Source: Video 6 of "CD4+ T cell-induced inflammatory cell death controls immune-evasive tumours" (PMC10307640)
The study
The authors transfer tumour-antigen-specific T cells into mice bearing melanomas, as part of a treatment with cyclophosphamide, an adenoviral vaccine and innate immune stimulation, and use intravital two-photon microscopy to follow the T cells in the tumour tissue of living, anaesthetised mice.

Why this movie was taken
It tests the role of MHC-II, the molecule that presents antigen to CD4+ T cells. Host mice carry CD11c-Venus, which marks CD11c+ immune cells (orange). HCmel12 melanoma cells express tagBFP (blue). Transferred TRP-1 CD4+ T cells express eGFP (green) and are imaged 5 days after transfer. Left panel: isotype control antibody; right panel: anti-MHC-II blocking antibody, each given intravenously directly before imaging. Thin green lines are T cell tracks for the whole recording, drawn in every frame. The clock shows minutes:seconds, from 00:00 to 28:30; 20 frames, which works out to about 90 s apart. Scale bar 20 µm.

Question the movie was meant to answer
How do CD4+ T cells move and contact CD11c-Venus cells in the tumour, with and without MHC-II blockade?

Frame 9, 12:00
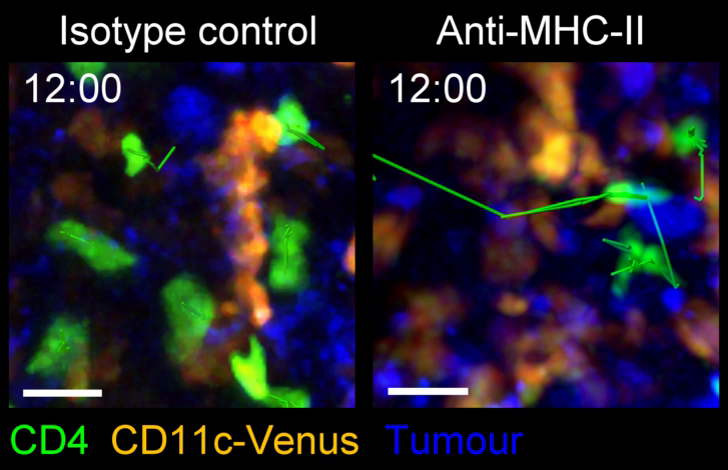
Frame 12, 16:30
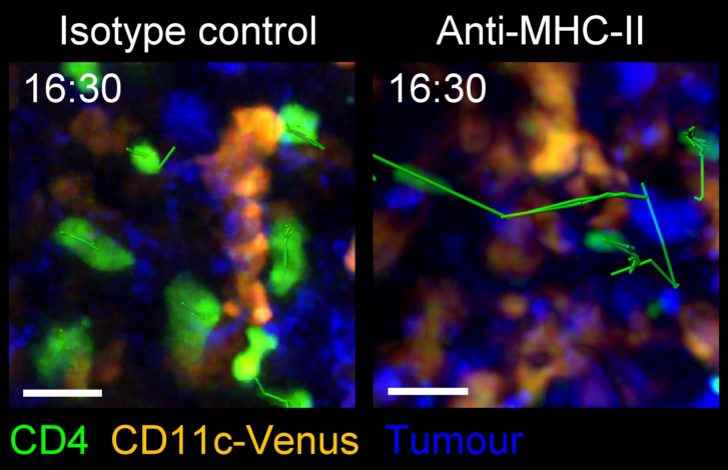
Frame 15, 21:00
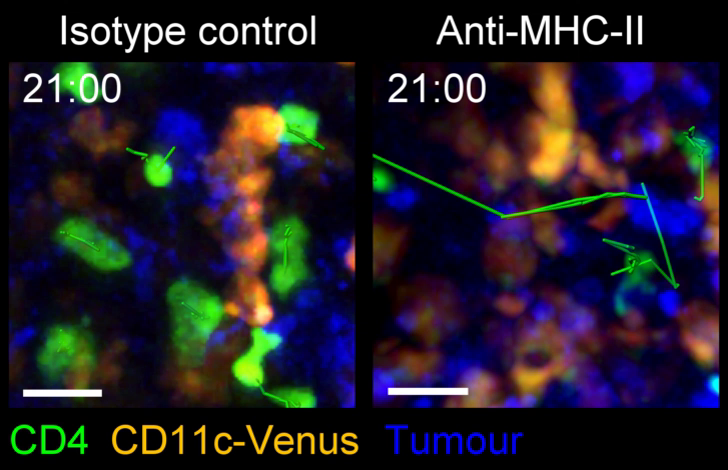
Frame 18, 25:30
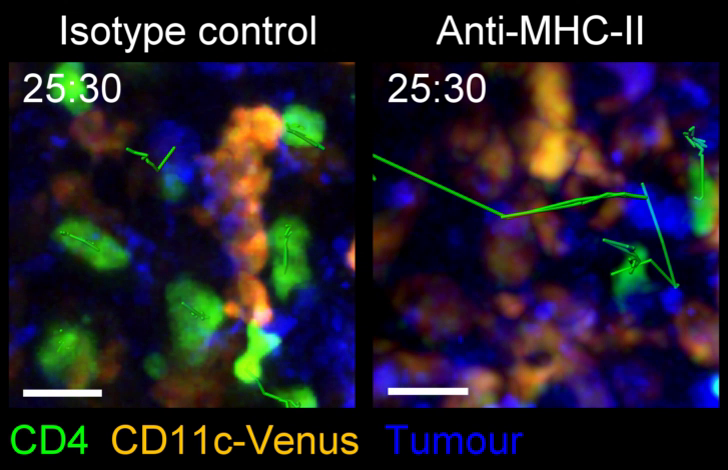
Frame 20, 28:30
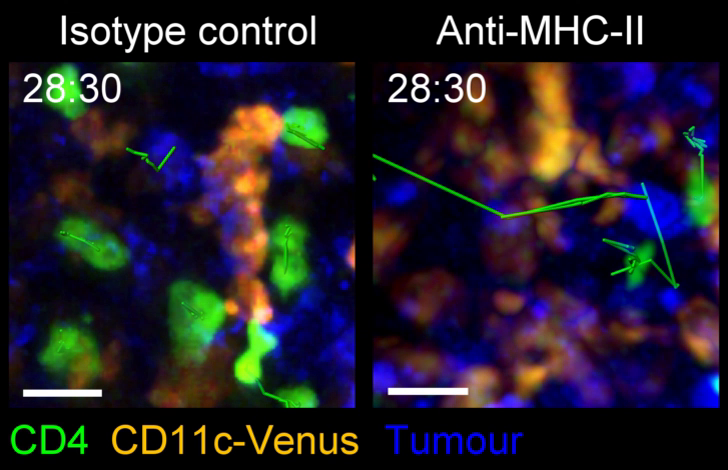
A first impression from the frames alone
One round T cell is replaced for one frame by about four small round eGFP+ bodies in a row across the chain, then one is seen again. Frames: a single round eGFP+ cell sits left of the chain at 21:00. At 22:30 about four sharp round bodies lie roughly in a line across the chain, one of them overlapping Venus signal. At 24:00 a single round cell is seen near the tumour cell, and the other bodies are gone. The drawn track seems to join the 21:00 and 24:00 positions with one straight segment, so this event may be missing from the speed data. Inference: one cell may have darted across the field while a z-stack was taken, so the projection shows it several times. That would mean bursts far faster than anything the 90 s tracks report, in the condition meant to be arrested. Alternatives are several T cells carried through a vessel crossing the chain, a short swarm of small T cells, or division or fragmentation. Division is unlikely because the extra bodies vanish within 90 s.

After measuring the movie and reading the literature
A round T cell briefly appears four times
In one of 20 time points, three clear and one partly hidden small round T-cell images line up across an immune-cell chain where 90 seconds earlier there was one; the cause is untested, but one or more loose round cells drifting while the slow 3D scan was taken is more likely than an arrested T cell sprinting.

What decides this case cannot be tested here: raw slices, slice times and a vessel dye are not in the published movie. So the event is seen once, and its cause is inferred.

In the isotype-control panel, a small eGFP+ T cell first crawls as an elongated cell, then rounds up by about 18:00 and sits beside the CD11c-Venus chain. In 1 of 20 frames (22:30) it is replaced by a row of small round bodies: three clear and a fourth partly hidden on the chain. They span 27.8 µm with 1.4 µm scatter about a line. At 24:00 one body remains; at 25:30 a dim one lies where the leftmost body had been. The observation is confirmed. The rest of the tissue stays within 0.05 px and is not duplicated, and the bodies are as sharp as the resting cell.

Each stack covers 48-60 µm in 4 µm steps every 60-90 s, so slices may be 4-7.5 s apart. A loose cell about 7 µm wide crosses only a few slices; if it drifts between them, the projection shows it several times. The spacing would then mean roughly 46-194 µm/min, against about 9 µm/min for effector CD4 T cells crawling in kidney capillaries, and this cell was round. The first reader's idea that the projection may repeat one cell is reasonable; the conclusion that arrested T cells make hidden bursts is not supported. Passive drift, by one cell or several, is more likely (about 60%).

Evidence against my reading is real. The gaps are uneven, the outlines are too sharp for fast flow, no vessel is visible, and the leftmost body matches a later position, as if it were a resident cell and the others visitors. Other transient objects pass lower left in the same frames. The row does not repeat in the three other movies opened. In Video 5, the Trp1-KO panel gives 14 one-frame green bodies in 9 of 16 frames and the control panels none in 48, but these are smaller and flattened, so they show only that fleeting objects are captured.

The paper does not report the event in what I read. Fig. 2l shows the same field without the row, and no data were excluded. The track joins the positions before and after by a 7.3 µm segment, so the row probably did not register as fast movement; that is inferred from the drawing. T cells rolling in tumour vessels, and trouble tracking fast cells at slow sampling, are known. The lesson is modest: check slices before counting round, loose cells as tissue T cells.

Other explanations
1. Active darting of one arrested T cell (first reader's reading): about 8%. For: same multi-slice logic; the cell crawled earlier. Against: implied speed is at least about 5-fold above the cited crawling mean, although that mean is from another organ; bodies are round, not elongated as when crawling.
2. Several cells present without flow (short-lived cluster): about 10%. For: equal brightness; A matches frame 18. Against: B-D would have to arrive and leave within 90 s each way.
3. Local jerk, or a processing fault affecting only this object: about 8%. Against: whole field stable, neighbours single; averaging would dim each copy, and A, B, D are at full brightness. A jerk of only the loose cell cannot be excluded.
4. Division or fragmentation: about 6%. Against: bright core 535 px in frame 17 against 559 in frame 15, and the extra bodies vanish.
5. Dead or dying round cell floating in fluid outside a vessel: about 8%. For: the cell rounded up; viability unknown. Against: nothing measured excludes it.
Body hue was dropped as a depth cue: blue at A and B in frame 16 (95, 118) lies within the range of frames 14-18 without the bodies (77-118, 96-115).

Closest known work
PMC6071013 (opened, passages read): nearest. Same: T cells rolling, crawling and adhering in tumour vessels; warns that automated tracking of fast cells is problematic because slow sampling makes movies discontinuous. Differs: CD8 cells, labelled vessels, no multi-slice copies in those passages. Left as new: only this single unexplained row in one frame.
PMC5821889 (opened, passages read): effector CD4 T cells adhere for about 13 min and crawl at about 9 µm/min in glomerular capillaries. Differs: kidney, no row.
PMC7387409 (opened, passages read): adoptive CD8 T cells in skin-flap melanoma. Same kind of preparation; nothing on flowing cells in the passages returned.
PMC3543396 (abstract only): whole-tissue movement artefacts in two-photon imaging.
Searches in checks returned no paper on this exact event.

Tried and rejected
Whole-field splice, drift and registration fault: rejected. Averaging blur: rejected on edges and brightness, with saturation limiting the test. Hue as depth: dropped. First transient detector: many small hits in Video 5 were noise, moving-cell edges or clock digits, so a strict one was run; it recovers the frame 16 event except A, and excludes first and last frames. It also merges C into a spot partly made of chain signal, and one aperture reading at D's edge was raised by the drawn C/D merge, so C is not sized. Correction to my first draft: nine Video 5 bodies were measured in a check (one further seed locked onto bright non-target signal and was discarded), with widths of 6-18 px; the strict count of 14 replaces that. Script runs in checks gave no measurements and were redone.

